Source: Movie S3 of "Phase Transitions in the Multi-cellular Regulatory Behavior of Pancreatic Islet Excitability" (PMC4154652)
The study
The authors combine network models with calcium imaging of islets isolated from mice to ask how islet activity depends on the proportion of inexcitable cells. Tamoxifen-induced, β-cell-specific Cre switches on an ATP-insensitive KATP channel subunit (Kir6.2[ΔN30,K185Q], co-expressed with GFP) in a variable fraction of cells, making those cells electrically inexcitable.

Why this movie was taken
It is one of four experimental movies covering different levels of mutant expression, from none to high; this islet has an intermediate level (roughly 10-20% GFP-positive). Single greyscale panel: Fura Red fluorescence, which gets DIMMER when intracellular calcium rises. GFP is not shown as a separate channel, so mutant cells are not marked. Islet in a microfluidic device at 37°C, 20 mM glucose; recording began about 10 min after the glucose change. Spinning-disk confocal, 40× objective, 1 frame per second (150 frames, so about 2.5 min if none were dropped); played at ×20. No clock or scale bar in the frames.

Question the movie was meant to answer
At this level of mutant expression, which cells, if any, change calcium at high glucose, where are they, and are any changes coordinated?

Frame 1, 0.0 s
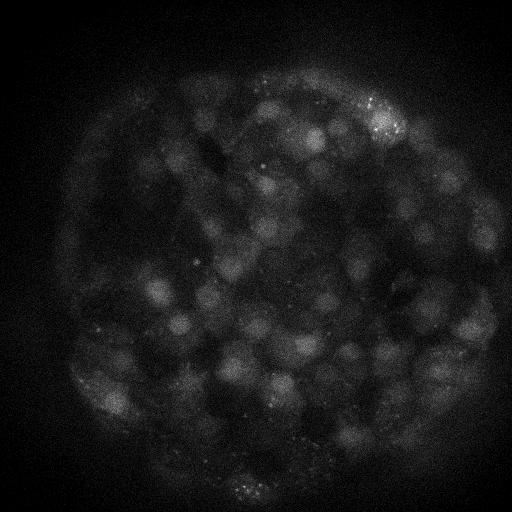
This is an intact mouse islet, a ball of mostly β-cells that convert blood glucose into insulin release. In a normal β-cell, glucose metabolism raises ATP, ATP closes KATP channels, the membrane depolarises, and voltage-gated channels admit calcium, which triggers secretion. Connexin36 gap junctions join β-cells electrically, so at high glucose a normal islet fires in near-synchronous bursts. Here probably 10-20% of cells carry KATP channels that ATP cannot close. They stay hyperpolarised and draw current from coupled neighbours, so the question is whether the excitable majority can still fire, and fire together.

The islet has had about 10 min in 20 mM glucose, long enough for wild-type β-cells to be active. Many cells show a brighter round centre, probably the nucleus, within dimmer cytoplasm, and a few at the rim hold bright puncta, probably dye trapped in organelles. Fura Red dims as calcium rises, but one frame cannot separate high calcium from poor dye loading, cell depth or the dark gaps that may be vessels. Nor can it identify mutant cells, since GFP is not shown. The starting calcium state is therefore undetermined; activity would appear as cells dimming and recovering, and coordination as neighbours doing so together or in sequence.

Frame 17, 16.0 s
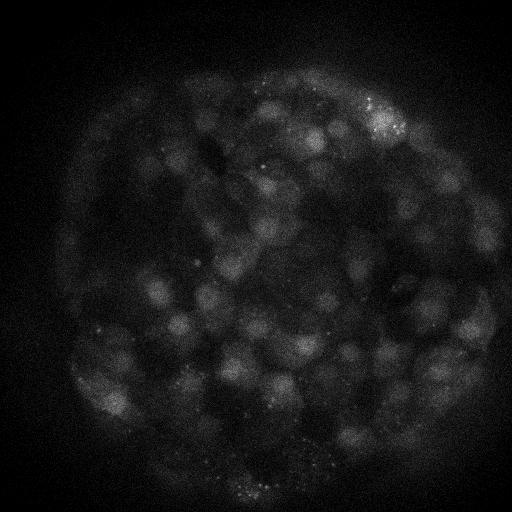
No islet-wide calcium burst starts or ends visibly over these 16 s. The cells keep nearly the same relative Fura Red brightness, with differences no larger than frame-to-frame flicker, and no group of neighbours dims and recovers together or in sequence.

Steady dye does not tell us that the β-cells are silent. They could be resting at low calcium because mutant KATP current, shared through gap junctions, holds their excitable neighbours below threshold. They could equally be on a sustained high-calcium plateau, or between bursts, since islet oscillations in other work can last from tens of seconds to several minutes. Weak changes in single cells could also be hidden by noise in this dim signal.

The bright puncta in the rim cells do rearrange while the cells stay in place. That fits dye-loaded organelles moving within living cells, and it is not evidence of calcium signalling.

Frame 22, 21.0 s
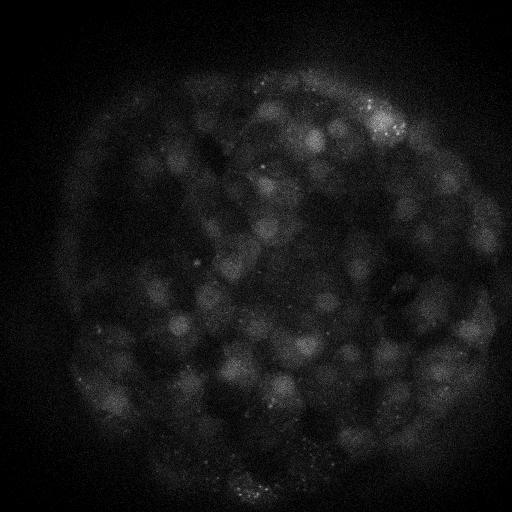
A calcium rise now starts at one side of the islet and spreads inward. The rim cells below the large dark area, and their neighbours toward the pole with bright puncta, lose Fura Red signal first, at about 17-18 s. Cells further in follow at 19-20 s, while the opposite side is only just beginning to dim at 21 s. By then nearly half of the measured cells have lost at least 5% of their signal. A lamp change would hit all cells at once, and this change moves from cell to cell.

Ten of 43 cells in this leading zone also fire brief, deeper transients. The second bright rim cell, below the dark area, dips at 18 s and again at 21 s. Several cells inward from it dip at 18-20 s, and the cell at the lower edge of the dark area loses about a third of its signal at 19-21 s. These are probably short bursts of voltage-gated calcium entry on top of a slower rise. Depolarising current passed through connexin36 would recruit cells in sequence, although a phase difference in metabolism across the islet could also produce the order. The cells that dim had calcium low enough to rise, so they were not on a saturated plateau before.

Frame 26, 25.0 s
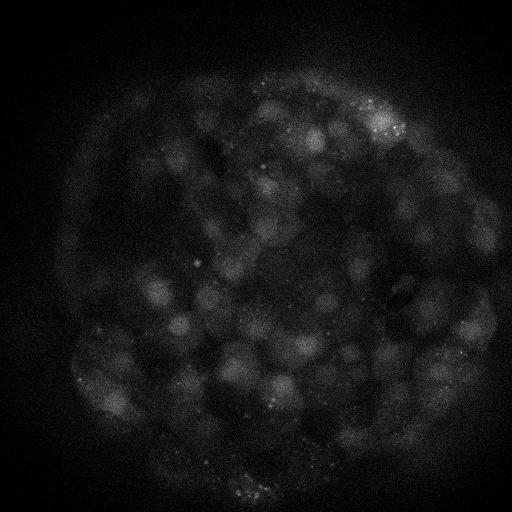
The calcium rise reaches the far side of the islet. Cells around the upper bright rim cell and on the rim opposite the starting side, which were still bright or only starting to dim at 21 s, are losing Fura Red signal by 23-25 s. The latest of them are about half-way through the fall at 25 s. Most cells have joined, so the excitable majority can still respond together, with a delay of about 6-9 s from first to last. Waves of fast oscillations in pancreas slices averaged about 80 µm/s (PMC3554663), which would cross an islet of usual size in a few seconds, so this front is probably slow. Current lost to mutant cells, which would delay each recruitment, is one possible reason.

The cell at the lower edge of the dark area clears most of its sharp transient between 22 and 25 s but stays about 7% below its starting signal. Its brief spike probably ended as its voltage-gated channels closed and pumps removed calcium, leaving a smaller sustained rise like that of its neighbours. Two cells farther across, one interior and one on the opposite rim, spike briefly at 24 s as the front passes.

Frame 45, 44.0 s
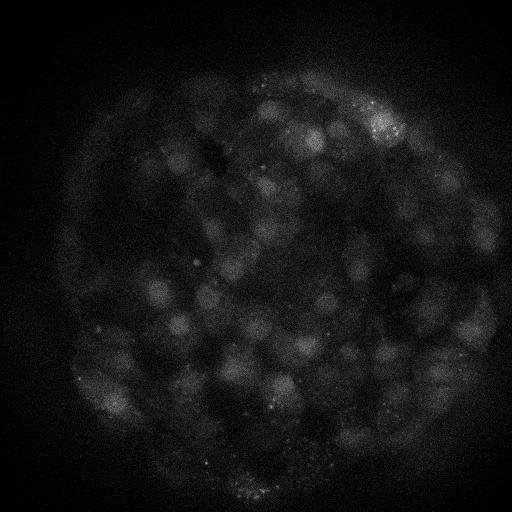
Most of the islet now holds calcium raised after the front has passed. The last cells finish dimming by about 28-30 s, and Fura Red then stays low to 44 s, typically 10-20% below its starting level. A plateau this long suggests that the β-cells remain depolarised, either firing steadily or in bursts too fast to resolve at one image per second.

Small groups and single cells fire brief transients of 1-2 s on top of the plateau, at different times. Neighbours on the far rim spike at 26 s and again around 36 s, cells along the inner edge of the dark area at 34 s, and two separate patches, one beside the upper dark area and one at the rim below it, at about 42 s. Depolarisation therefore still jumps locally between neighbours without recruiting the whole islet, which fits current being absorbed on the way, probably by mutant cells.

A few cells, including one bright interior cell near the punctate pole, fade smoothly with no step at all, as bleaching would do. They may be inexcitable mutant cells or non-β cells, or may have had high calcium already. Organelle puncta in rim cells keep rearranging.

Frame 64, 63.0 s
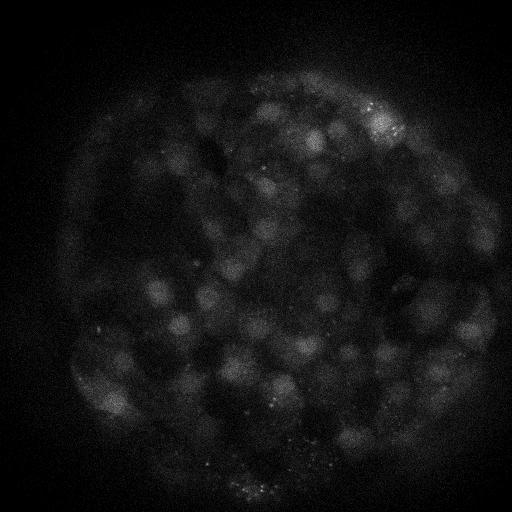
A volley of brief calcium transients crosses the islet at 50-56 s, and then the raised calcium begins to fall. About a third of the measured cells dip for 1-3 s. The rim cells below the large dark area go first, at 50-51 s, several interior cells follow at 52-53 s, and cells on the opposite rim dip at 54 s. This is roughly the direction the earlier rise took. The cell at the lower edge of the dark area fires late, at 55-56 s, so the route is not a single smooth front. Cells between responders often show little, which would fit an excitation that advances through some coupled cells and fails in others.

After 57 s the transients stop, and Fura Red starts to brighten in many cells up to 63 s. Bleaching cannot brighten the dye, so calcium is being removed. The β-cells are probably repolarising, closing their voltage-gated channels while pumps return calcium to the ER and out of the cell. The volley and the end of the plateau come close together, but whether one causes the other cannot be seen. The sequence now looks like a slow burst that has passed its peak.

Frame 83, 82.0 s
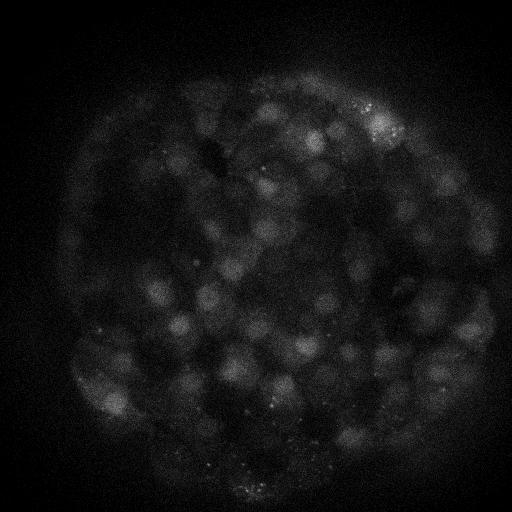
The islet slowly clears calcium from 63 to 82 s. About half of the measured cells brighten by more than 3% in Fura Red, along the rim and deep inside alike, and the brief transients that marked the plateau are absent. A decline spread over tens of seconds is much slower than the removal of a single 1-3 s transient, so it probably reflects a gradual fall in calcium entry as the cells repolarise, with the ER perhaps slowing it by releasing stored calcium.

The brightening happens over most of the islet, so the falling phase is shared even though no sharp front can be followed. In other islets, metabolism that swings slowly and reopens native KATP channels is thought to end such slow episodes (PMC8021717). Here the mutant channels would add to that potassium current, but neither current is reported by the dye.

The few cells that took no part in the first rise keep fading steadily, as expected from bleaching. This makes a recovering lamp or focus an unlikely explanation for the others. Puncta at the outer edge of the bright rim cell regroup while its body stays put, consistent with organelle movement rather than calcium signalling.

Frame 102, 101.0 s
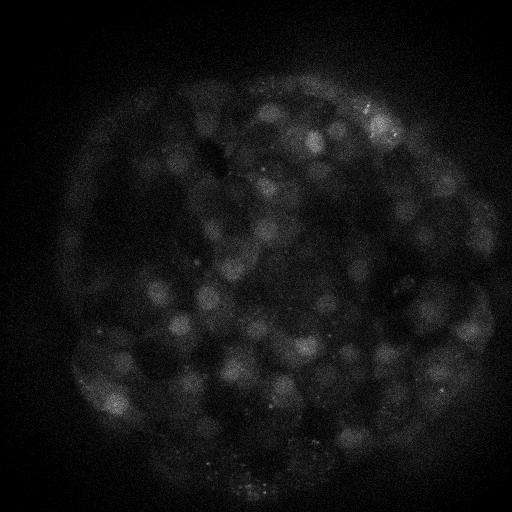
Calcium approaches its low level again between 82 and 101 s. Fura Red creeps up a little further and then flattens, reaching about 93% of its starting brightness in a typical cell. Cells that never joined the slow rise have meanwhile faded to about 80-90%, so bleaching could account for the remaining gap and the responding cells may have returned close to their starting calcium. No brief transient is detectable in any measured cell.

The islet is thus probably in the quiet phase between two episodes. Its β-cells are repolarised together, and no single cell escapes, as would be expected if gap junctions spread the hyperpolarising potassium current. The quiet does not by itself show that mutant cells impose it, because slow oscillations in normal islets have silent phases too. Glucose is still high, so the pause is more likely to come from the cells' own slow metabolic or ionic feedback than from lack of fuel, although the frames cannot tell which.

Puncta in the bright rim cell and at the far pole keep rearranging, as expected of organelles in living cells, so gross cell death is an unlikely reason for the quiet.

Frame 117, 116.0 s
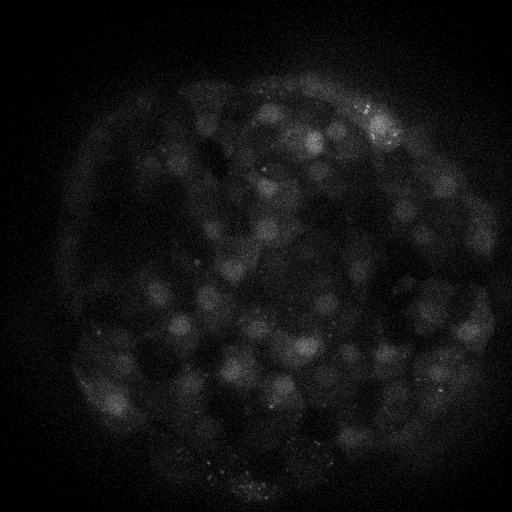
A second slow calcium rise begins on the same side of the islet as the first. Fura Red stays near its recovered level until about 108 s, then falls in the rim cells below the large dark area and in neighbours toward the punctate pole, at roughly 108-112 s. The dimming spreads inward and up to the dark area by 114-116 s, while the cells around the upper bright rim cell are only starting to change. Nearly half of the measured cells have lost at least 5% since 107 s. The same order is seen as at 17-25 s, which supports calcium over a focal shift.

Brief transients again ride on the front. Cells inward of the rim dip at 111-112 s, another at 114 s, and two neighbours at the lower edge of the dark area at 115 s. The cells on the starting side probably reach threshold first because they have higher excitability, or lose less current to mutant neighbours. Peripheral cells also lead slow calcium waves in other mouse islets, although there the leaders often change (PMC11820133).

The two rises start about 93 s apart, so the islet probably runs a slow oscillation of about one and a half minutes. Two cycles are too few to call it regular.

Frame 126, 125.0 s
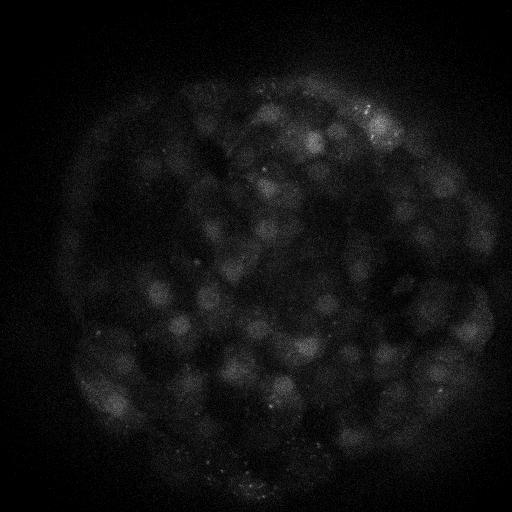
The second calcium rise sweeps over the rest of the islet. Between 116 and 125 s more than half of the measured cells lose at least 5% of their Fura Red signal. The far rim falls around 117-119 s and the cells near the upper bright rim cell are last, at about 121-123 s. The crossing takes roughly 12 s, at least as slow as the first, again with neighbours recruited in sequence.

Sixteen of 43 cells add brief transients during this passage. The cell at the lower edge of the large dark area drops clearly at 119 s and recovers by 122 s, a sharp event on top of a signal that is already lowered. A neighbour toward the islet centre dips at the same time but less, so some current probably passes between them. Others, scattered from the far rim to beside the smaller dark gap, dip between 117 and 125 s.

The cells near the lower rim cell stay dim without recovering. This is what a sustained calcium plateau would do, and the dimming has now reached almost every part of the islet in order, so a tilt of the sample is unlikely. Repeated passage in the same direction shows that the coupled network can still carry a shared response at this level of mutant cells.

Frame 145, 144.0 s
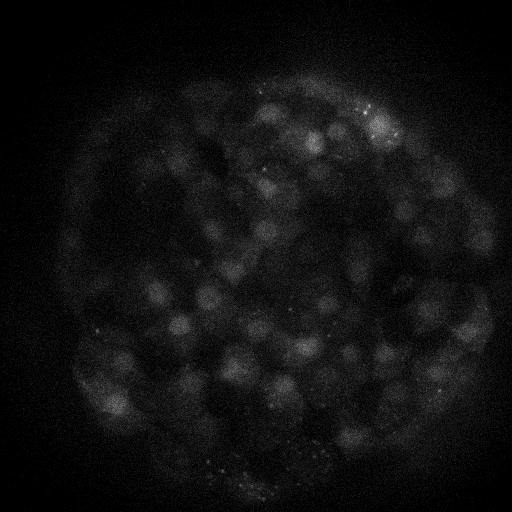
The islet stays on its second calcium plateau, and a volley of brief transients passes over it at 131-138 s. The baseline Fura Red hardly changes from 125 to 144 s, so most cells probably remain depolarised. On top of it, 18 of 43 measured cells dip for 1-2 s in clusters. The pair of rim cells below the large dark area fires at 131-132 s. Several patches in the half nearer the punctate pole, out to the opposite rim, fire together at 135-136 s. A group around the edge of the dark area, including the cell that fired at 119 s and one along its inner edge, fires at 137-138 s.

So many cells within a few seconds are more than random timing would give, and the two cells beside the dark area are part of a larger coordinated event. The jumps between separate patches suggest excitation travelling through coupled cells that lie partly out of this plane, with gaps where cells do not fire. Such gaps would fit mutant cells absorbing the current, but the cells are unmarked. No single clear path can be read.

The transients end by 139 s, and no further dip is found to 144 s. The plateau itself persists, so the short bursts and the slow rise are separable.

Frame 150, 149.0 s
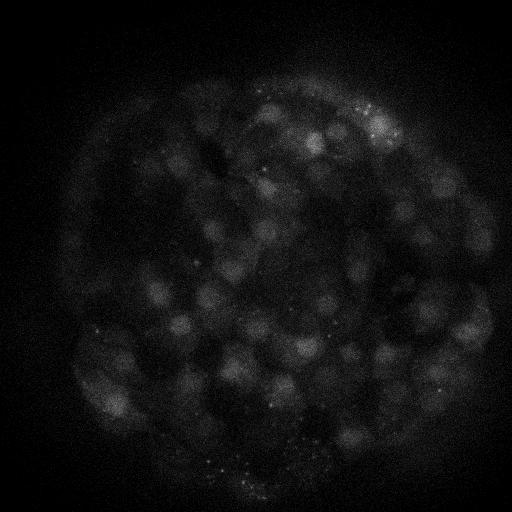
The islet ends the recording with its second calcium plateau still in place. The typical cell keeps its lowered Fura Red through 149 s, so calcium has not yet returned toward the level seen between the two rises. The two cells beside the large dark area have recovered from their brief dip at 138 s but not from the slower fall. One more local event occurs: the pair of neighbouring rim cells below the dark area, which led earlier volleys, dims together for about a second at 146 s, by about 12%. Most of the other cells do not follow, so this excitation stayed local.

Over about 2.5 min at high glucose, the islet therefore shows two slow, islet-wide calcium rises that start on the same side and cross in about 10 s, with short transients on their plateaus. Most excitable β-cells still respond in a shared sequence, and a few cells never join. Current drained into mutant cells may explain the slow spread and patchy volleys. This remains inferred, because the mutant cells are unmarked, the non-joiners could be non-β cells, and two rises do not establish a stable rhythm.

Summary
In a normal islet at high glucose, ATP closes KATP channels, β-cells depolarise and admit calcium, and gap junctions pull neighbours into shared bursts. Here, probably 10-20% of cells carry KATP channels that ATP cannot close, and these should drain current from coupled excitable cells.

The islet still produces two slow, shared calcium rises. Each begins at the rim below the large dark area, at about 17 s and again at about 109 s, and reaches the opposite side about 10 s later. Fura Red falls by 10-20% in most cells. The first plateau lasts to about 55 s and then calcium clears slowly until about 100 s; the second plateau persists at 149 s. Short transients of 1-3 s ride on the rises and plateaus, with volleys at 50-56 s and 131-138 s, and none is detected in the quiet phase (57-109 s). A few cells only fade smoothly and never join.

This fits an excitable majority that still fires together while mutant cells slow the spread and leave gaps. That mechanism is inferred, because mutant cells are unmarked.

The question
Most cells change calcium at high glucose, and the changes are coordinated. About 70% of the measured cells show both slow falls in Fura Red, in a similar order each time (compare 15, 19, 21 and 28 s with 108, 112, 116 and 125 s). The lead cells lie at the rim below the large dark area and the last ones around the upper bright rim cell. Single transients are more local, but many cells fire within seconds in the volleys.

A lamp or focus change is unlikely, because the fall moves from cell to cell and non-joining cells fade smoothly throughout. Among the companion islets, one of each kind, the control oscillates about every 12 s and the low-expression islet about every 21 s, while the high-expression islet shows no shared oscillation. This islet, with rises about 93 s apart, still has shared activity but is slower. One islet per level cannot prove that mutant fraction sets the period. The movie also cannot show whether non-joiners are mutant or non-β cells, or give absolute calcium.

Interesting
1. Both slow rises start on the same side. These rim cells may be more excitable, or have fewer mutant partners. In other islets the leading cells are peripheral but often change (PMC11820133). I am fairly confident of the shared origin and unsure of the cause, with only two cycles. Mapping GFP and connexin36 onto many cycles, then blocking gap junctions, would test this.

2. Fast transients occur on the slow rises and plateaus and stop in the quiet phase. In pancreas slices, fast oscillations are likewise densest near the peaks of slow ones, and the slow component is thought to reflect metabolism (PMC8021717). Short transients may be electrical bursts gated by a slow metabolic cycle, or ER calcium release. Voltage recording at higher speed with an ATP or NADH sensor, and calcium-channel block, would separate these.

3. Volleys jump between separate patches and leave cells between them steady. Links may run out of the plane, or mutant cells may block the route. The patches are clear, the reason is not. Imaging the whole islet volume with GFP would show whether the gaps are mutant cells.

